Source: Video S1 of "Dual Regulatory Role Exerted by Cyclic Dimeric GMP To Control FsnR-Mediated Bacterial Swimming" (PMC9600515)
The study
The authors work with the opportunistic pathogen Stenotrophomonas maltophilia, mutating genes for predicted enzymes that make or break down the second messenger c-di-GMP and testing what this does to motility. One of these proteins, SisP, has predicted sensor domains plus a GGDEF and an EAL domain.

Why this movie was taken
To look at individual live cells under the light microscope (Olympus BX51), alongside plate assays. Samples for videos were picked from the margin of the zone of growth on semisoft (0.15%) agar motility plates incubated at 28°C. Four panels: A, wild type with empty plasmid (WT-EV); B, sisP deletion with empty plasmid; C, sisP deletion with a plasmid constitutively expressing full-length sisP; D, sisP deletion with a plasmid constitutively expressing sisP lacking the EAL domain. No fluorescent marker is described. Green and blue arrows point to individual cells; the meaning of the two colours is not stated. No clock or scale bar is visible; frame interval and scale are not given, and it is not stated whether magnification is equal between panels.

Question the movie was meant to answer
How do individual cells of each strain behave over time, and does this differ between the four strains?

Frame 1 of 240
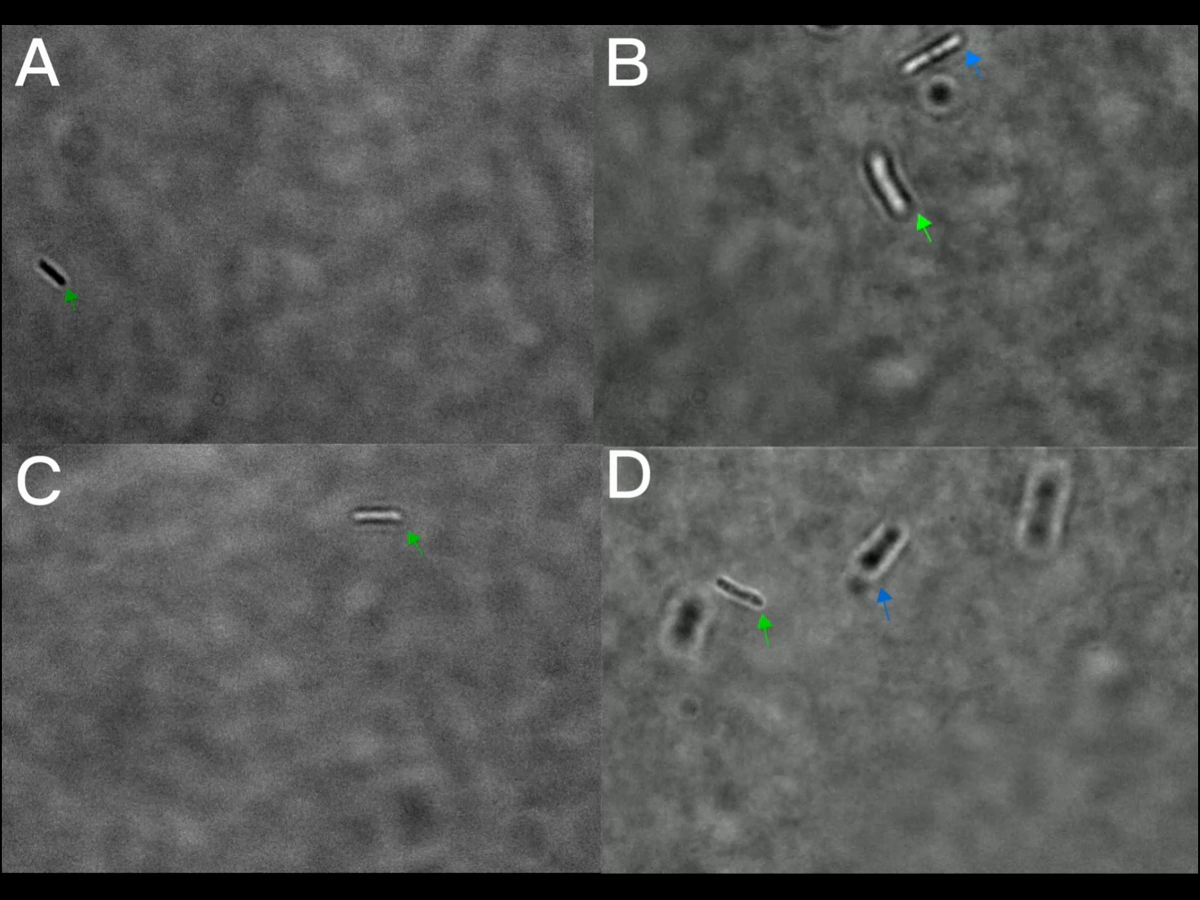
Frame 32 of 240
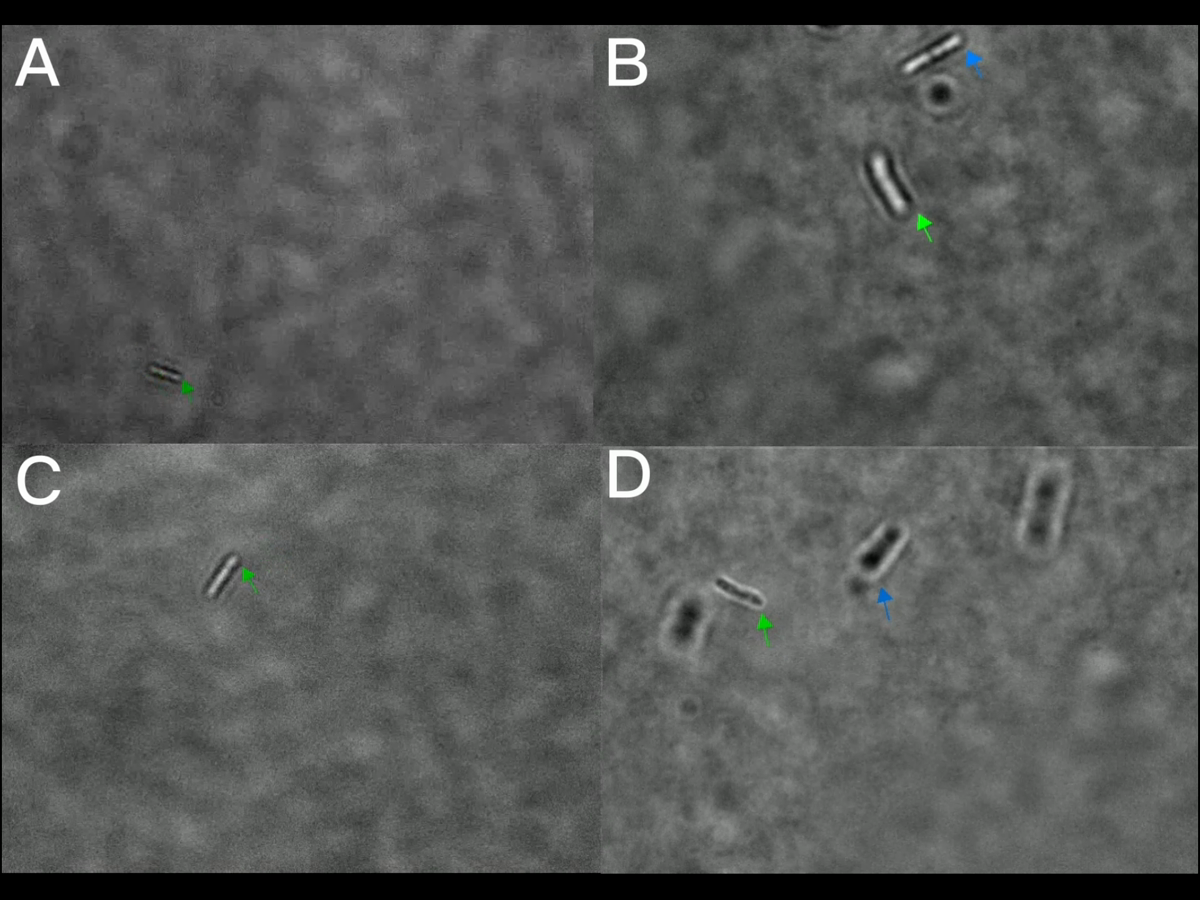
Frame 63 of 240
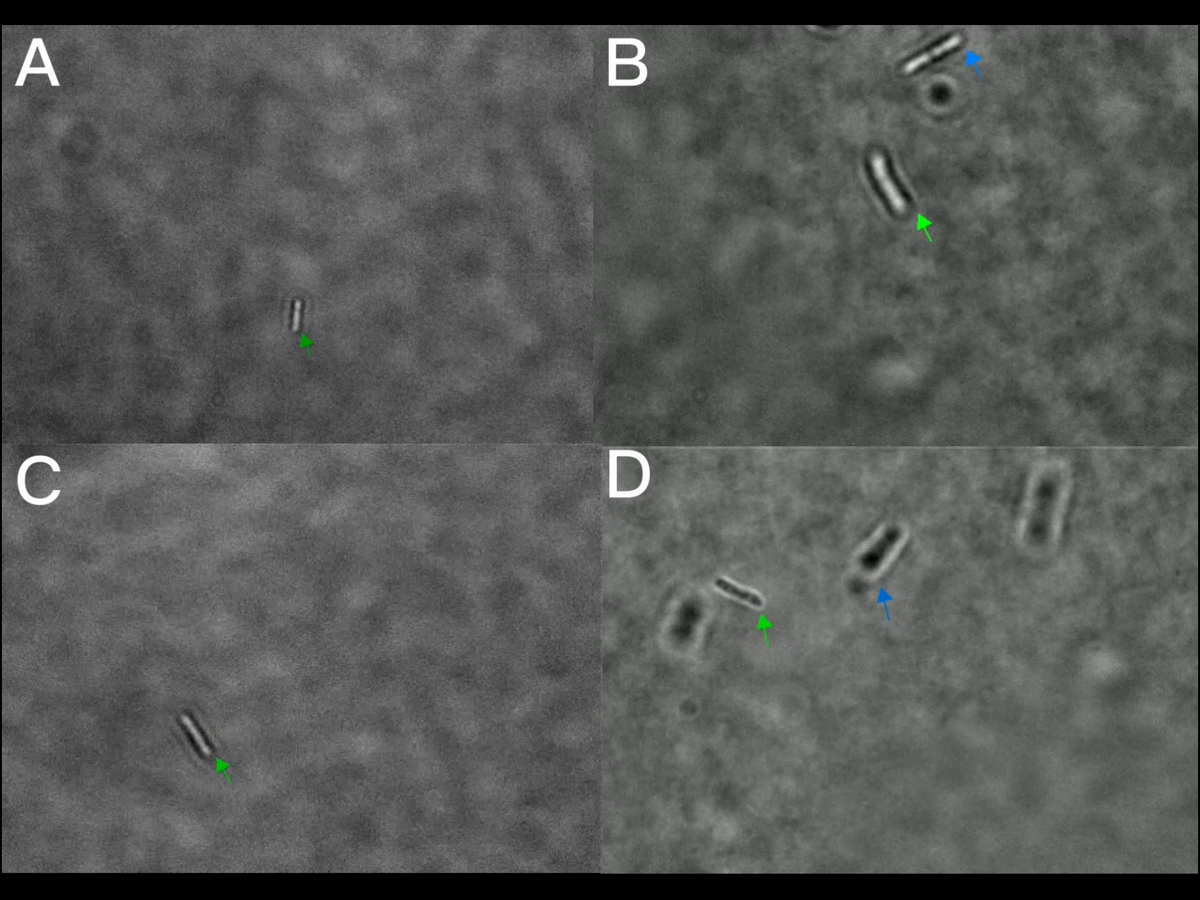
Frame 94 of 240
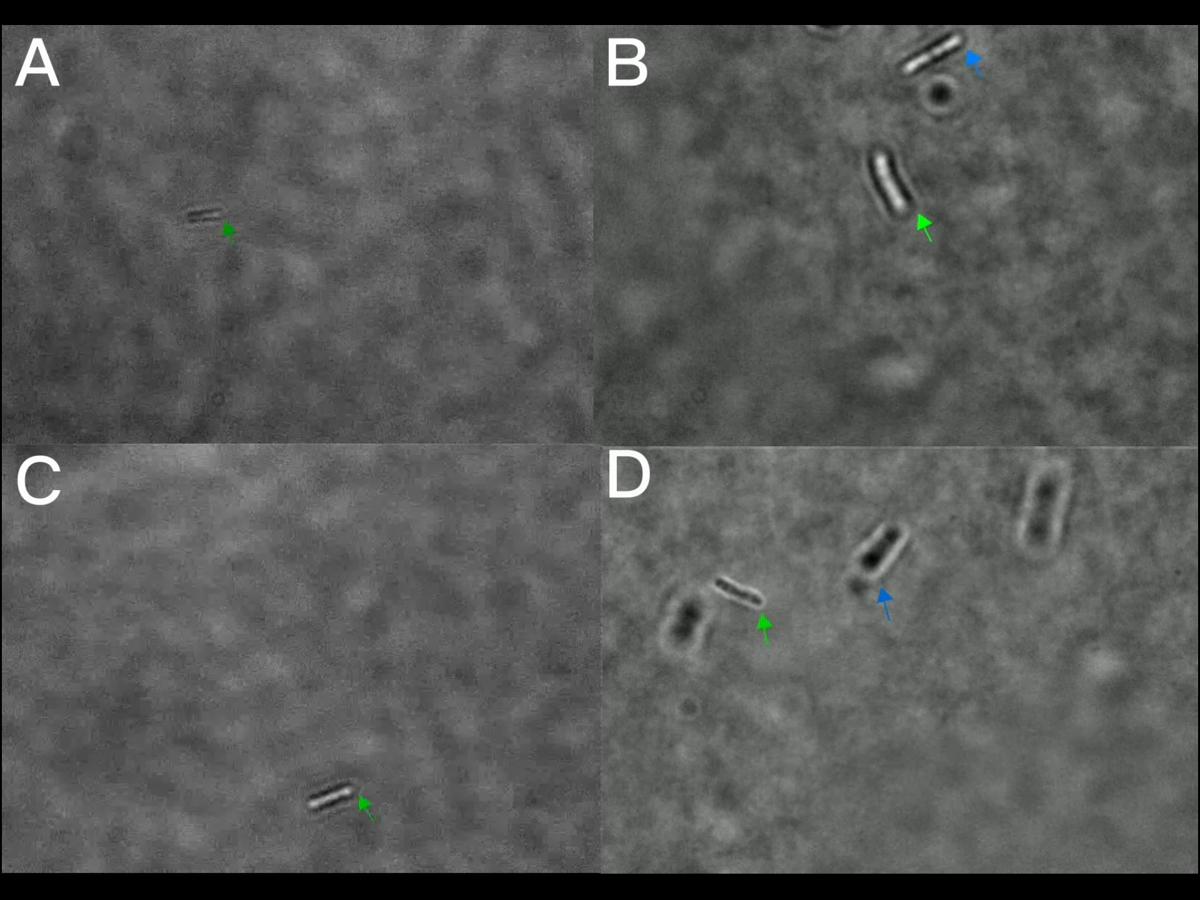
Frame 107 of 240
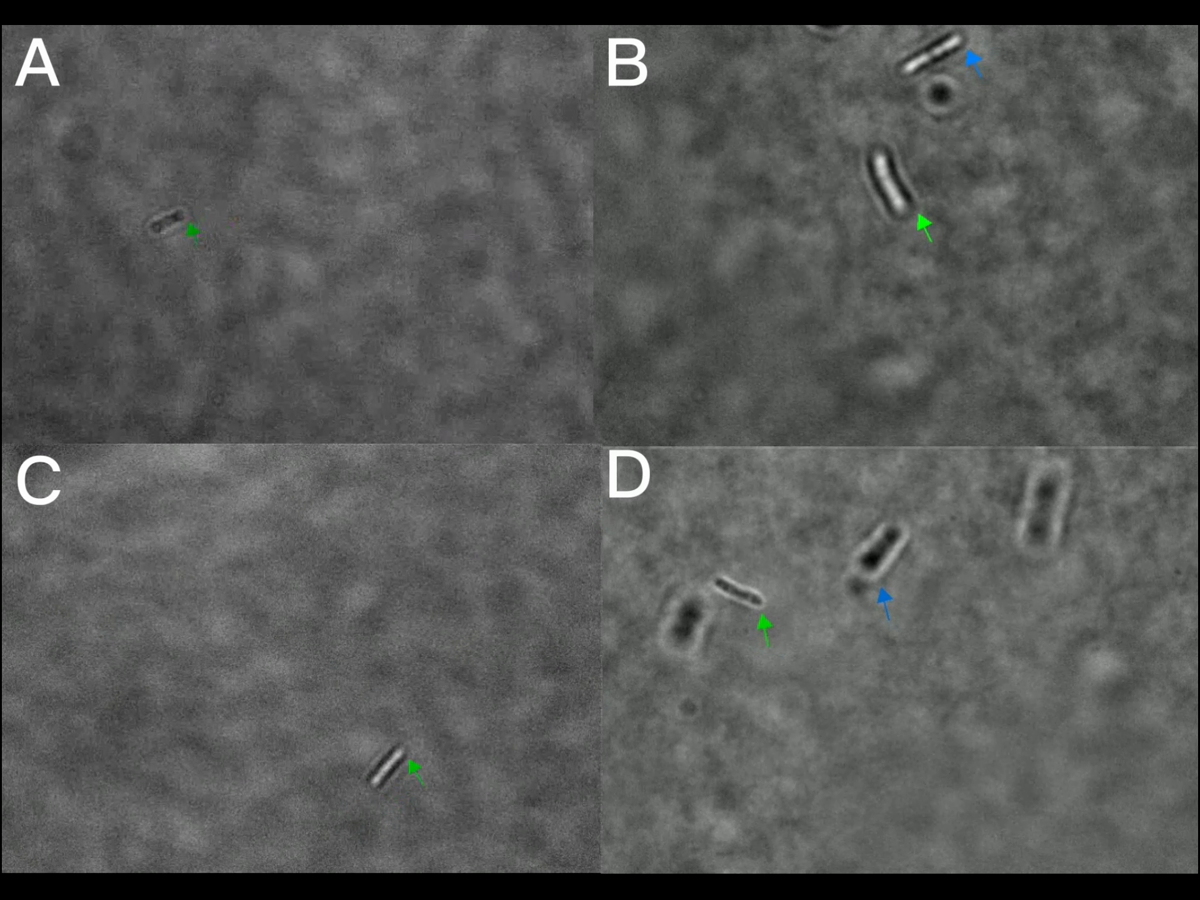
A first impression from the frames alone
In both swimmers the fast phase curves counterclockwise and the slow phase clockwise, so the fast phase may be the pulled one. Seen: both cells circle counterclockwise when fast. Both curve clockwise at about half that pace or less after one reversal, and neither makes a large flick. Established: turning sense beside a wall depends on motor direction and on which wall is viewed. In some polar-flagellated bacteria, backward swimming near a wall is the faster and more tightly curved mode. Inference: the notes treat the slow phase as the abnormal, pulled or wrapped mode. The assignment could be inverted, with fast circling being pulled swimming and the slow phase ordinary pushing. This would matter for how S. maltophilia explores surfaces and agar pores.

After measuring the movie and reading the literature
Bacteria reverse, slow down and turn oppositely
Two swimming bacteria each circled one way quickly, reversed once and then swam at about half that speed or less, with a bend the other way in one and only later in the other; this resembles a known change of flagellar mode and cannot show which end was pulling.

The tests that would decide this claim cannot be run here: flagella are invisible, and neither the wall viewed nor the image handedness is stated. What follows rests on two cells.

Polar-flagellated bacteria reverse by reversing their motors. Beside a wall, rotation of helix and body also bends the path. The first reader saw both swimmers circle counterclockwise when fast and bend clockwise when slow, and suggested that the fast phase might be the pulled one.

I tracked both cells. The movie holds about 40 distinct images, each repeated six times throughout. In 2 of 2 cells a fast counterclockwise phase ends in one reversal without a flick and a slower phase follows. The wild-type cell falls from 31.8 to 12.5 px per image with no overlap. The complemented cell falls from a median of 33 to 15 px, but only after one more fast interval, and it had already slowed once without reversing. Immobile cells shift by 0.04-0.55 px on average. A leftward drift of 12 px would erase the drop in the complemented cell; neighbouring objects do not move together, so this is unlikely but not excluded.

The turning sense is less uniform. The slow phase is clockwise throughout in 1 of 2 cells (-0.22 +- 0.03 deg/px). In the wild type it first bends counterclockwise (+0.16 +- 0.03) and later clockwise (-0.22 +- 0.03). A slow out-of-focus object nearby curves counterclockwise. The wild type's fast path is also nearly straight at first, in another focal state, so height above the wall may matter.

Does this identify the pulled phase? No. By inference from low-Reynolds-number mechanics, reversing the motor reverses both travel and turning, so a cell backs along its own arc, as the complemented cell does within 6 px. The flip is expected either way.

Speed offers a weak hint. In tufted P. putida, pushing and pulling have similar speeds, while a wrapped bundle is slower and mostly straight. Most swimmers' strains here have two to four flagella, polar in this species. A slower, wrapped-like phase is my best guess at about 45%; lowered torque remains open. Against it, the slow paths do bend, and no pulling run separates fast and slow in the wild type. V. cholerae's backward runs curve more near surfaces but are not faster.

The source describes the swimming as relatively normal, and the figures opened plot no tracks. The nearest paper is the P. putida study; what remains new is an unlabelled two-cell example in S. maltophilia.

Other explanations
1. Fast = pulled, slow = ordinary pushing (about 15%). Not testable here. For: backward segments typically curve more near surfaces (V. cholerae paper), and the fast phase is the more curved one in 2 of 2 cells. Against: forward and backward speeds there are close (90 and 86 um/s), as are push and pull in P. putida. Pushers with a left-handed helix turn right near the coverslip in P. putida, so CCW here would suggest pulling if the viewing side matched, and pushing if the wall were the other one or the image mirrored; neither is known.
2. Lowered motor torque or an incomplete bundle, without wrapping (about 25%). For: C slows to 11.7 px at frame 149 without reversing, then recovers. Against: sustained slowness begins only after reversal in 2 of 2.
3. Height above the wall shapes curvature (a partial cause in A, about 50%; can act together with any of the above). For: A is nearly straight while its core is dark (frames 5-29) and turns about 21 deg/block from frame 35, when the core is mostly bright, at unchanged speed. Against: at frames 95-101 A still turns strongly with a darkish core; C's core is bright in both phases.
4. Artefact or drift explaining the whole effect in both cells (under 10%); drift explaining much of C's slowing (about 15%). Sampling is even, jitter small, other objects do not move together.

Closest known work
Nearest: PMC5711944 (opened): P. putida with a polar tuft; push, pull and slower wrapped modes; pushers curve right and pullers left near a coverslip; wrapped mostly straight; push-pull-wrapped sequence. Same: reversal with slowing, weakly curved slow runs. Differs: species, labelled flagella, hundreds of runs. Left as new: only a two-cell, unlabelled example in S. maltophilia.
PMC8478464 (opened): V. cholerae; backward runs roughly retrace forward runs and typically curve more near surfaces; speeds nearly equal. Same: retracing. Differs: single flagellum, no two-fold slowing.
PMC13507449 (opened): P. putida modes assigned from labelled bundles; wrapping reported in several polar species.
PMC2732543 (opened): S. maltophilia has one to several polar flagella; no tracking in the passages read.
PMC9765564, PMC9021275, PMC6158295, PMC5155295 (not opened; abstracts): related multi-mode or near-surface swimming.

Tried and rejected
Uneven sampling as the cause of slowing: rejected over the whole file. Tracker jitter: rejected. Uniform flow: rejected for the fast phases; in late C unlikely but not excluded; untestable in A's slow phase. A general rule 'slow means clockwise': not supported. A's early slow phase bends CCW, C's slow episode at frames 149-167 is straight, and the out-of-focus object in C (8-24 px/block, frames 185-239) turns from up to left, that is CCW (its height and identity are unknown). Wall identity from defocus: not possible, core brightness gives no absolute height. Searches for S. maltophilia tracking or wrapping and for faster backward circling in polar bacteria gave no direct precedent.

